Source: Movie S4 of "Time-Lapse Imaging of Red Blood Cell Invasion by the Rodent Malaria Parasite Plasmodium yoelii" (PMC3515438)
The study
The authors set up live imaging of the blood stage of the rodent malaria parasite P. yoelii (lines 17XL and 17X1.1), to follow the parasite's free form, the merozoite, and red blood cells (RBCs), and to compare timing with the human parasite P. falciparum.

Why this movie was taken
It follows the non-lethal line P. yoelii 17X1.1 with mouse RBCs over a long recording, as a supplement to the movies of merozoite release and invasion. Infected blood from CBA mice was diluted to 0.25% RBCs in culture medium and filmed in a chamber slide at 37°C within an hour of bleeding. Single panel, transmitted light (differential interference contrast), 60x oil objective; no fluorescent marker, so grey shading shows relief, not a label. Images were captured every 0.1 s; the printed clock runs from 280.0 to 1390.8 s. What its zero marks is not stated. Many file frames are repeats, so use the clock. No scale bar is visible in the first or last frame.

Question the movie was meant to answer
How do the merozoite and the RBC behave, and what is the state of each by the end of the recording?

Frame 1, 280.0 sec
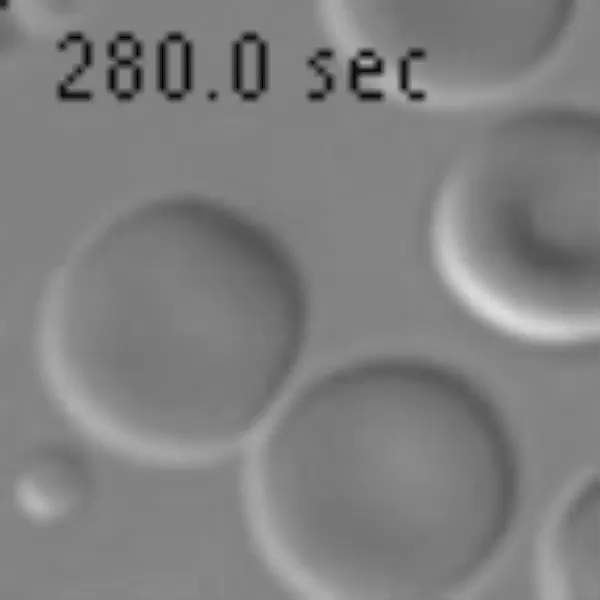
The system is a mouse red cell and the parasite that must enter it to multiply. A merozoite is a short-lived, polarised cell: in Plasmodium generally, it sticks to the red cell through surface proteins, turns its apical end to the membrane, secretes its rhoptry and microneme contents to build a moving junction, and pulls itself in with an actin-myosin motor, sealing itself in a vacuole. The red cell has no nucleus and cannot engulf anything, but its spectrin-backed membrane bends easily, and in other work it deforms during attachment and often crenates (turns spiky) after entry, usually recovering within minutes (PMC7723409). The recording asks how both partners fare over about 18 minutes.

At this moment the red cells look undisturbed. The two central neighbours, touching or nearly so, have smooth, round outlines and shallow relief, while another keeps the deep central dimple of a biconcave disc. No spikes, indentation or internal parasite can be made out. A small round body lies just off the left-hand red cell and is probably a free merozoite: the wider companion recording (Movie S2) shows this same field on the same clock, with an infected cell bursting at about zero and shedding a crowd of bodies of this size. A clear gap still separates it from the red cell here.

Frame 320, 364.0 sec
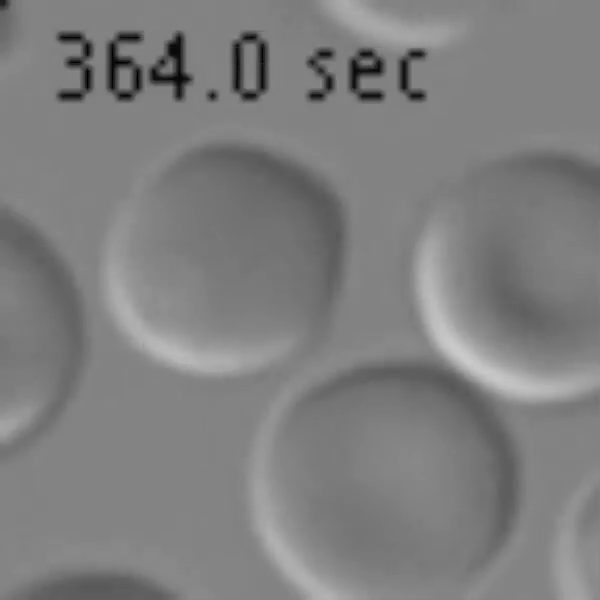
The left-hand red cell has probably just been invaded. The merozoite meets its rim from about 285 s, moves onto its face by 294.4 s, and the membrane then folds violently around it, peaking at about 299 s, when the cell is briefly some 15 percent narrower. The folds relax by 306.4 s, as in *P. falciparum*, where about 10 s of strong deformation precedes entry (PMC4344246). The merozoite then rests at the rim from 308.8 s to about 326 s, sinks in between 328 and 335 s, and lies as a small ringed form within the outline until about 345 s. Attachment, buckling, rest and a roughly 10 s inward movement fit motor-driven entry, which makes a merozoite far likelier than debris. Entry is still inferred: a parasite on the upper or lower surface could look similar.

The host then changes. From about 335 s its outline is a little under a tenth narrower than before contact and one side turns angular by 364 s, while the touching neighbour stays round and full-sized. A local response is therefore likelier than a change in the medium, perhaps early ion and water loss before crenation, although no spikes are visible. From about 350 s the parasite cannot be resolved, probably because it lies out of focus.

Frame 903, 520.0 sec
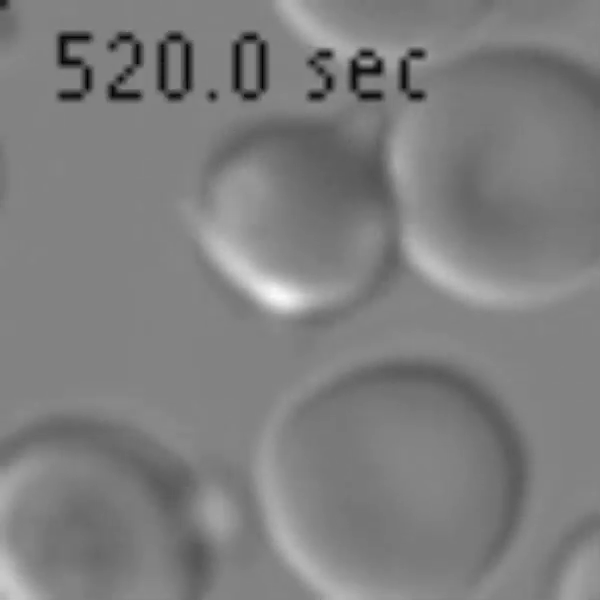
The invaded red cell is now crenating. Its sides turn straight by 390.4 s, then cave in between drawn-out corners by 416.8 s, roughly 80 s after the parasite appeared inside. It next rounds into a compact body with a few projections. By 520 s it is nearly spherical and roughly a sixth narrower than at 364 s, with steeper relief: a sphero-echinocyte-like state. This fits a completed attack but does not prove entry, because in *P. falciparum* crenation follows the probable discharge of the rhoptries and can occur when entry itself is blocked (PMC4344246). Loss of ions and water is a possible mechanism, untested here. Rounding alone also narrows a disc, so water loss cannot be measured from its outline. One projection reaches the lower neighbour, then stands free at 493.6 s, so it belongs to this cell. Both neighbours stay smooth, again favouring a local cause.

The internal parasite remains unidentified: a small spot near the upper edge could be it or a spicule seen end-on. Another small body, probably a merozoite, visits the lower neighbour: it blurs over that cell's edge and face from about 487 to 503 s, comes into focus at its rim by 508 s, and by 515 s sits against the lower-left red cell. Neither cell buckles, so this is passing contact.

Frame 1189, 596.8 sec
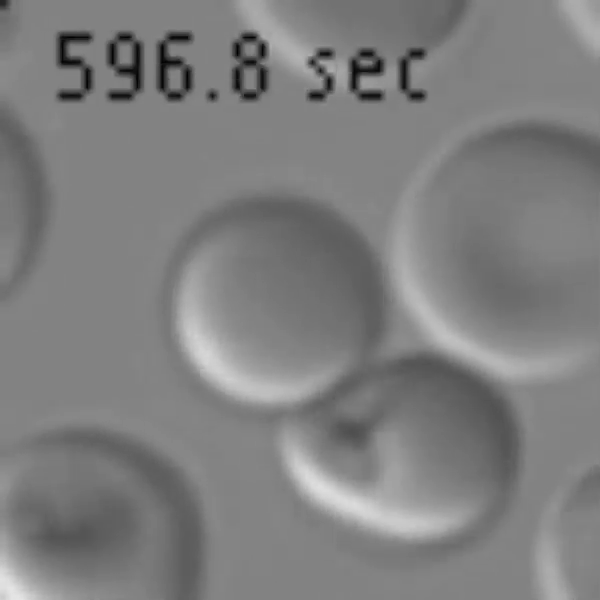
A second red cell, the lower neighbour, is now under attack. The small body leaves the lower-left cell, touches the neighbour's rim by about 527 s and sits over its face in a shallow ring by 534.4 s. The membrane then buckles in two bouts, with deep folds radiating from the body at 536.8 to 541.6 s and again, more strongly, at 546.4 to 553.6 s. The folds relax by 558.4 s, and the body rests in place for about 20 s. In *P. falciparum*, such waves accompany merozoite adhesion and precede entry. From 580.0 s a dark pit opens beside the body, which becomes hard to resolve as the cell narrows; entry may be under way but is not shown. Early host shrinkage or pressure from the adjoining cell could also contribute.

The first host keeps shifting its projections until about 573 s, then loses them and is a smooth sphere by 596.8 s. This is not recovery: no disc dimple returns, so its membrane surplus over volume probably remains reduced through swelling or membrane loss. The lower-left cell carries a small raised spot beside its dimple at 525 to 537 s. Movie S2 shows a similar spot in that cell before these merozoites were released, so it could be an older inclusion, perhaps a young parasite already inside.

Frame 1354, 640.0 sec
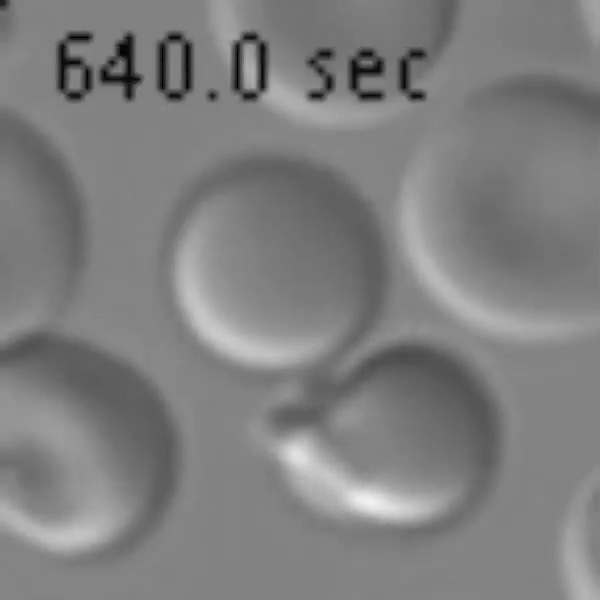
The second host is now collapsing around the attack site. Its pit shifts to the rim by 604.0 s, the cell draws out to a blunt point there by 611.2 s, and from 625.6 s small irregular knobs border a deep notch while the rest of the cell bulges round and smooth. The cell may also be rolling, bringing the pit into side view. The adjoining red cells have eased away, yet the notch deepens, so the pressure I allowed for is now unlikely to sustain it.

In *P. falciparum*, the whole pre-entry stage averages about 10 s (PMC4344246); this deformation has persisted for about 60 s, so it fits early post-entry crenation better, resembling the first host's angular stage. Entry remains unproven: a knob could be the merozoite still outside, or a fold of host membrane.

The first host stays a smooth sphere of steady width, so its rounding is holding. The lower-left cell keeps its dimple as it drifts and tilts, again arguing against a general medium effect.

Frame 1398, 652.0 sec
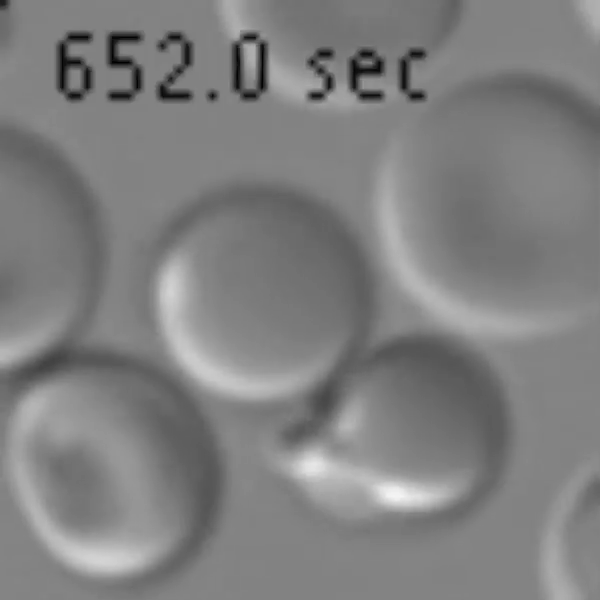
The second host is still folding rather than recovering, now about 72 s into its present bout of deformation. Its pinched side has partly separated from the rounded main body: by 649.6 s a sharp ridge divides that bulge from a thin, low-relief flap, and a small raised spot stands inside the notch. Membrane probably gathers into folds on this side while most of the cell's contents stay in the bulge, as expected if surface is becoming excessive for volume. Early crenation after entry remains the best reading, but the raised spot could be the merozoite, still outside or just beneath the membrane, or simply a fold. The first host drifts back against the notch, so contact may help shape the folds again, though it did not start this deepening.

The first host remains spherical; its left rim steepens locally at the end, too briefly to interpret. The lower-left cell tilts into fuller view with its dimple intact and no spikes, so it shows no damage, though its earlier spot leaves open an older inclusion.

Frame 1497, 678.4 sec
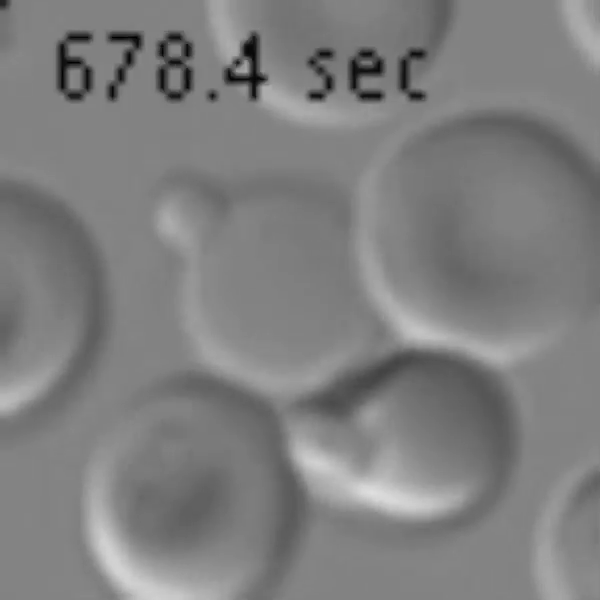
The first host is probably lysing. A round body pushes out of its upper-left side by 656.8 s, next to where I called the rim steepening too brief to interpret, and it enlarges while staying attached. From about 668 s the cell's relief collapses, falling to less than half in about 10 s and nearly flat at 678.4 s, though its width changes little. Relief here depends on refractive index, so haemoglobin is probably leaking out and leaving a ghost. A focus shift is less likely, because adjacent cells keep their relief. A smooth sphere has no spare membrane, so further swelling or a local weak point could rupture it; that makes the earlier sphere look pre-lytic. The body is about merozoite-sized and could be the parasite being expelled, but a membrane bleb would look similar.

The second host keeps its notch and ridge, now crowded by its neighbours. The lower-left cell bends and tilts in passing, then shows its dimpled face again by 678.4 s, so contact probably deformed it. A small spot lies beside its dimple at about 660 s and looks ring-like at about 676 s; this could be a parasite inside, but nothing shows a new invasion.

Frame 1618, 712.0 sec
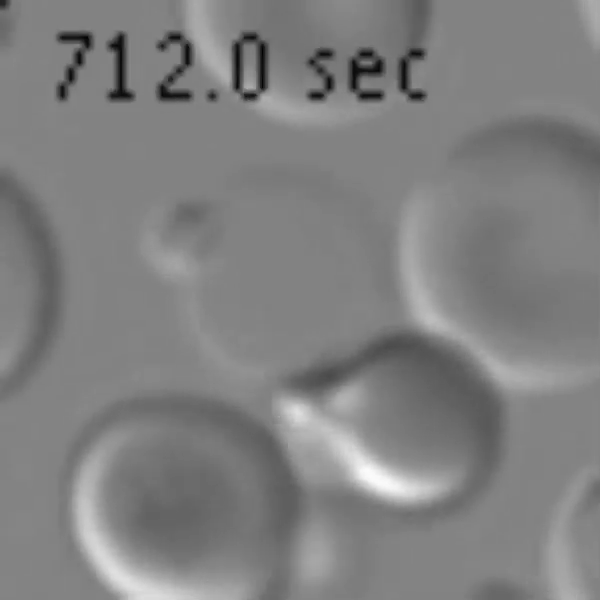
The first host has almost certainly lysed and now persists as a ghost, the emptied membrane shell. Its remaining relief fades more slowly after 678.4 s, leaving only a faint round outline of about the same width by 712 s, while nearby cells keep their contrast. The spectrin-backed membrane has therefore not visibly collapsed as the haemoglobin probably left, some 5.5 minutes after the parasite seemed to enter.

The attached body keeps its relief as the ghost fades, so its contents are not simply draining with the host's. That favours a parasite over an open membrane bleb, though a sealed, haemoglobin-filled vesicle remains possible. By 712 s it shows a shaded spot within a paler rim, from either a changed shape or a changed tilt.

The second host draws its folded side into a narrower, pointed tail beside a smooth, rounded body, probably by continued crenation. Small bumps border the notch at 690 to 705 s, then smooth out; none can be identified as the merozoite. Unlike the ghost, this cell retains strong relief, so it has not lysed.

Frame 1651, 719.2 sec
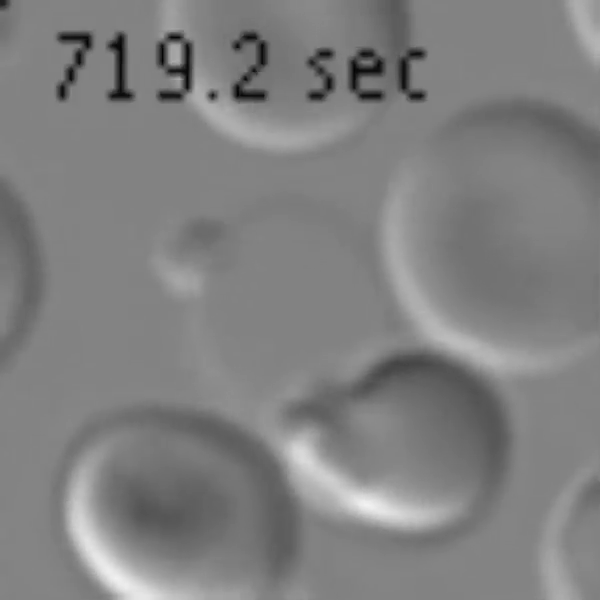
The second host is reshuffling its folds again: its pointed tail shortens into a blunt, knobbly stub as the rounded body broadens toward it. The thin flap on the lower side narrows and joins the main contour from 716.8 s, while the pale patch inside the notch fades to a faint shading by 719.2 s. The membrane is probably redistributing from one large fold into smaller projections. The change spans only about 7 s, in a cell that has changed shape repeatedly, so it is too brief to call rounding up. A roll that turns the tail partly toward the viewer could produce some of the same change, so neither swelling nor membrane loss can be concluded. The lumps on the stub could include the merozoite, but none is distinct enough to identify.

The ghost keeps its faint, round outline, and its attached body still holds its relief. The body's shaded spot and pale rim give way to simple side-to-side shading by 716.8 s, so tilt is the likelier cause of that pattern than a lasting shape change.

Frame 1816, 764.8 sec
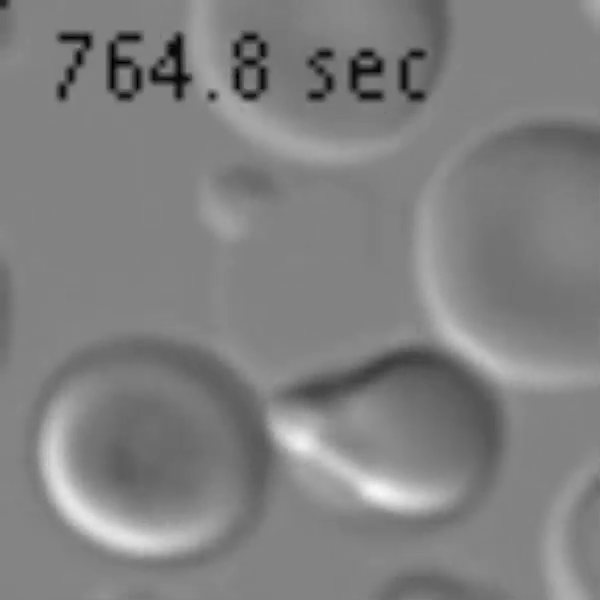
The second host returns to a tailed form instead of rounding up. Its knobbly stub smooths and draws out again, already tapered by 733.6 s, and by 764.8 s the cell is a teardrop with a rounded body. The thin flap reappears along the lower side from 733.6 s, and a pale spot shows in the notch at 740.8 to 750.4 s before blending into the surface. Membrane is probably still shifting between folds, with a slow roll changing which ones face us; the spot is no more identifiable as a merozoite than before. The tail tip meets the lower-left cell from about 740.8 s and stays against it, but tapering began earlier, so contact or adhesion could only help hold the shape.

The lower-left cell swings face-on, round with a shallow dimple and no spikes, so it still seems undamaged. The ghost grows harder to trace, yet its attached body travels with it and keeps its relief, so the two remain joined.

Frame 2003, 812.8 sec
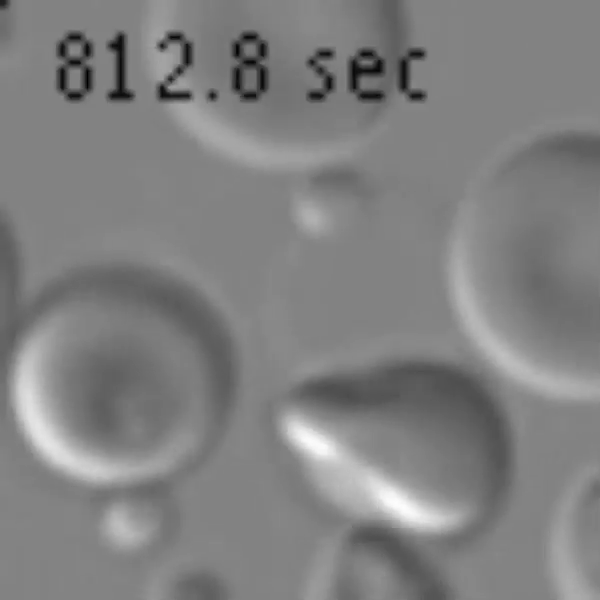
The second host holds its teardrop shape without help from its neighbour, so adhesion to the lower-left cell is not needed to maintain it. The two cells separate by 798.4 s, yet the tail stays pointed instead of springing back. The thin flap beneath the tail broadens, making that side more wedge-shaped; membrane is probably still being redistributed, though a slow roll could also expose more of the flap. Strong relief shows that this cell has kept its contents, unlike the first host.

The lower-left cell is now meeting a small body of suitable size for a merozoite. The body lies below it at 781.6 s, clear of it at 788.8 s, then close to the rim at 805.6 and 812.8 s in different places. That suggests passing or intermittent contact, not stable attachment. A faint spot in the cell's dimple from about 788.8 s resembles the one seen in this cell before, so it is probably the same inclusion returning to focus and not the body outside. The cell shows no buckling or spikes.

The ghost and its attached body drift together, still joined.

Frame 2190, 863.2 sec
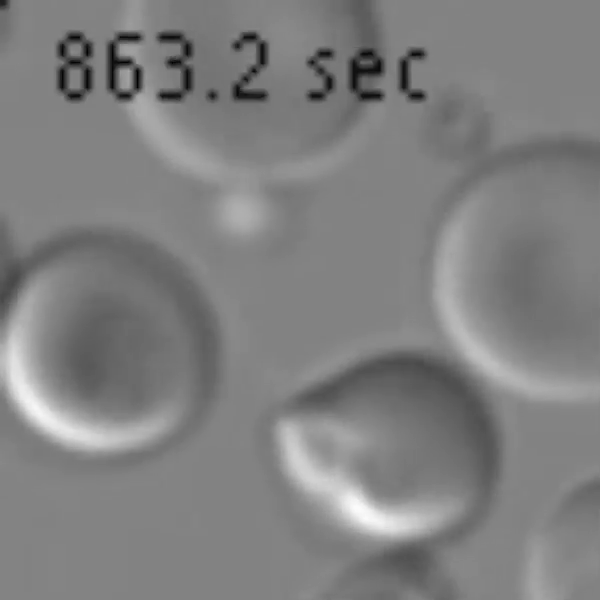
The second host abruptly compacts, its long tail giving way to a short, knobbly corner. A small body rests against the tail from 822.4 to 846.4 s, with only a brief dent there at about 834 s. Within the next 2.4 s the tail collapses and the body is no longer distinct; the cell then shows a broad rounded mass with a lumpy rim and a pit until about 858 s, and a short point remains at 863.2 s. Membrane is probably being redistributed into smaller projections, but so abrupt a change could also be a roll turning the tail toward us, and the body could be among the lumps. Its contact precedes the change without proving a cause.

The lower-left cell carries the dimple spot through 856.0 s, sometimes ringed, before it becomes unresolvable. Its recurrence favours a real particle, possibly a young parasite inside. Yet the cell stays smooth and dimpled, and no entry was seen here.

The ghost's rim is barely traceable after about 830 s, running below its body toward the second host, so the two probably remain joined. That body blurs, probably leaving focus, and sits near the upper cell without deforming it.

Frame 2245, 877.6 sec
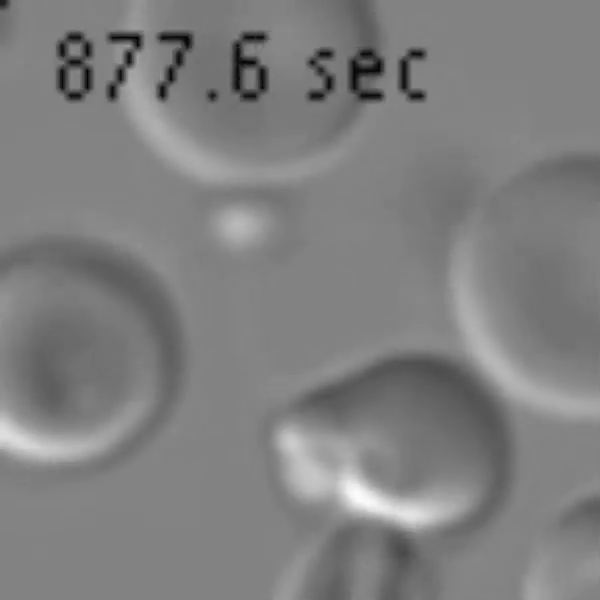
The second host keeps a tight stub instead of rounding into a sphere, and its surface is folding further on that side. The short corner breaks into knobs by 868.0 s, and a notch then sets it off from the smooth main body, with a small pit persisting at the junction. Excess membrane is probably gathering into small projections, as in continued crenation; a small roll could expose knobs already there, and one could be a parasite. The gradual change and steady body outline make the large roll I allowed for less necessary. An edge-on red cell meets it below, but the knobs were already forming. Strong relief shows no sign of lysis.

A small body touches or overlaps the right-hand red cell at 868.0 s, then moves off and blurs within seconds, leaving no dent: a passing encounter, not attachment. The body from the ghost likewise meets the upper cell's rim at 870.4 s and separates, so it is not firmly bound. The lower-left cell drifts away smooth and dimpled, its former spot still unresolved.

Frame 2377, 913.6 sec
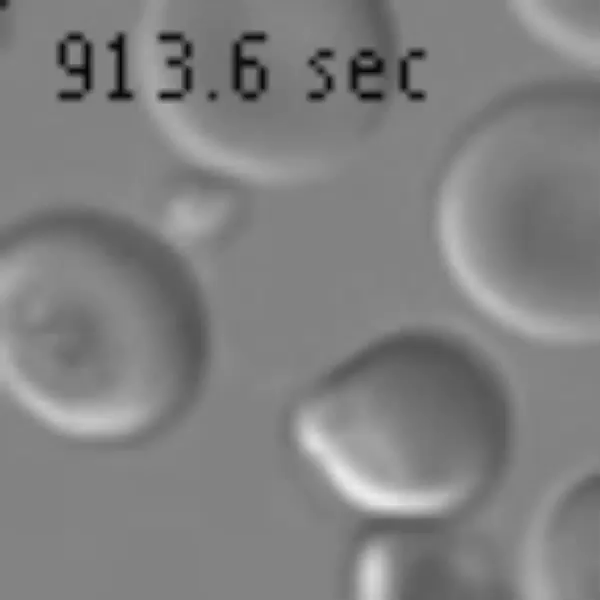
The second host is smoothing and compacting, so the knobs I read as continued crenation were transient. They persist to about 889.6 s, then the notch fills between 889.6 and 901.6 s. By 913.6 s a single blunt nub remains on a teardrop roughly a tenth shorter than before. Membrane folds have probably been drawn back into the main surface, through slight swelling or membrane loss, as may have happened before the first host became a sphere; a small roll could also hide folds. The cell keeps strong relief and is neither spherical nor lysed.

The dimpled lower-left cell drifts back, and a small raised spot with a fine crease appears off-centre in its dimple at 913.6 s. This could be the earlier spot returning to focus, but a parasite cannot be confirmed, and the rim shows no spikes.

The body from the ghost looks lobed from 896.8 s and ends at or very near this cell's rim without denting it. The ghost's faint rim can still be traced from the body toward the second host at 887 to 906 s, so the body is probably still fixed to the whole ghost and a changed tilt best explains its shape.

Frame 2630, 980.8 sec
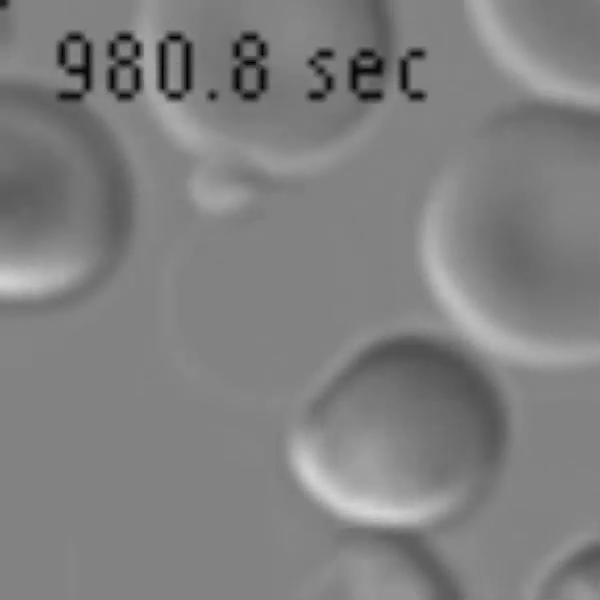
The second host is rounding up much as the first did, its last nub flattening gradually into the rim. The nub is blunter by 925.6 s, briefly sharper again at 947.2 s, and only a low shoulder by 980.8 s. Overall length hardly changes, so the membrane is probably being drawn into a tauter, more spherical surface by slight swelling or membrane loss, though a roll could hide part of the nub. Its strong relief shows no lysis.

The first host's ghost is still intact: its faint round outline becomes clearer from 935.2 s, running from the small body, about five minutes after its contents faded. The body stays at that outline as both drift, so it is most simply a body still fixed to the whole ghost. It touches or nearly touches the dimpled cell's rim at about 964 s, then ends against the upper cell, denting neither.

The dimpled cell's spot fades after about 930 s as the cell tilts and bends; it shows no spikes.

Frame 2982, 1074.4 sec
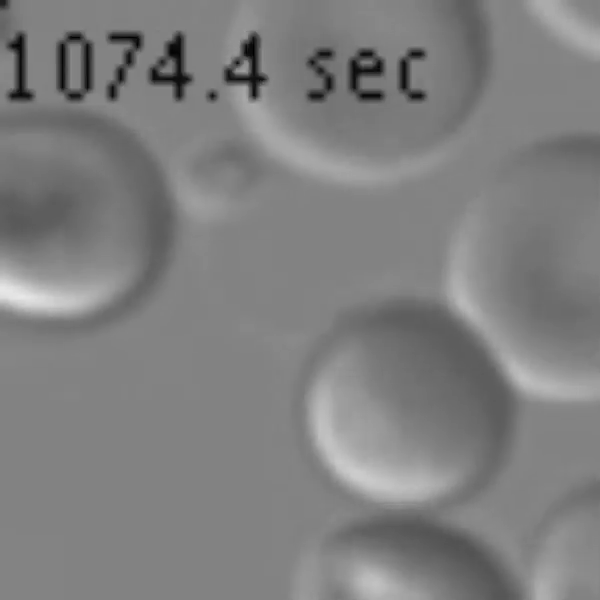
The second host has now become a nearly smooth sphere, the state that preceded lysis in the first host. Its shoulder persists until about 1043.2 s, then sinks into the rim, and by 1074.4 s the long axis is slightly shorter and the short axis longer. A roll could hide a nub, but rounding this gradual better fits slight swelling or membrane loss using up the spare surface. The adjoining right-hand red cell flattens where they meet from about 1012.0 s while the second host stays rounded, as expected if it is the tauter of the two. Its relief does not drop, so it has kept its contents. If the attack began near 534 s, it has taken roughly twice as long to round as the first host did.

The ghost's rim stays faintly traceable, dimmest after about 1060 s, always with its body at the edge. The body leaves the upper cell and reaches, or nearly reaches, a dimpled cell from about 1040 s. It looks two-part, then ring-like and blurred, probably from tilt and defocus. No dent or buckling follows, so this is contact at most, with no sign of invasion.

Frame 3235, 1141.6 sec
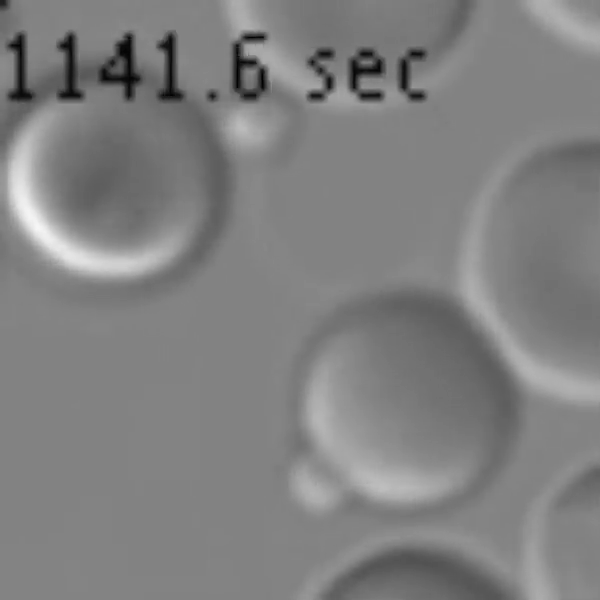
The second host is repeating the step that came just before lysis in the first: a small round body is emerging from its rim. The rim bulges faintly at 1098.4 s, clearly by 1108.0 s, and by 1132.0 s a distinct body stands out, still attached at 1141.6 s. The bulge appears while the cell below is touching, but keeps growing after that cell moves away, so pressing cannot explain it all. The body is merozoite-sized and could be a parasite being expelled, though a tense sphere could also shed a membrane bleb, and a body hidden beneath the cell could have slid into view. The host's width holds and its relief softens slightly; haemoglobin loss may be starting, but the cell is far from a ghost.

The first ghost's faint circle is again traceable beside its own body, so the shell survives nearly eight minutes after fading. That body meets or nearly meets the dimpled cell's rim without denting it. The dimpled cell folds briefly, then regains a round, dimpled face without spikes, again arguing against a general medium effect.

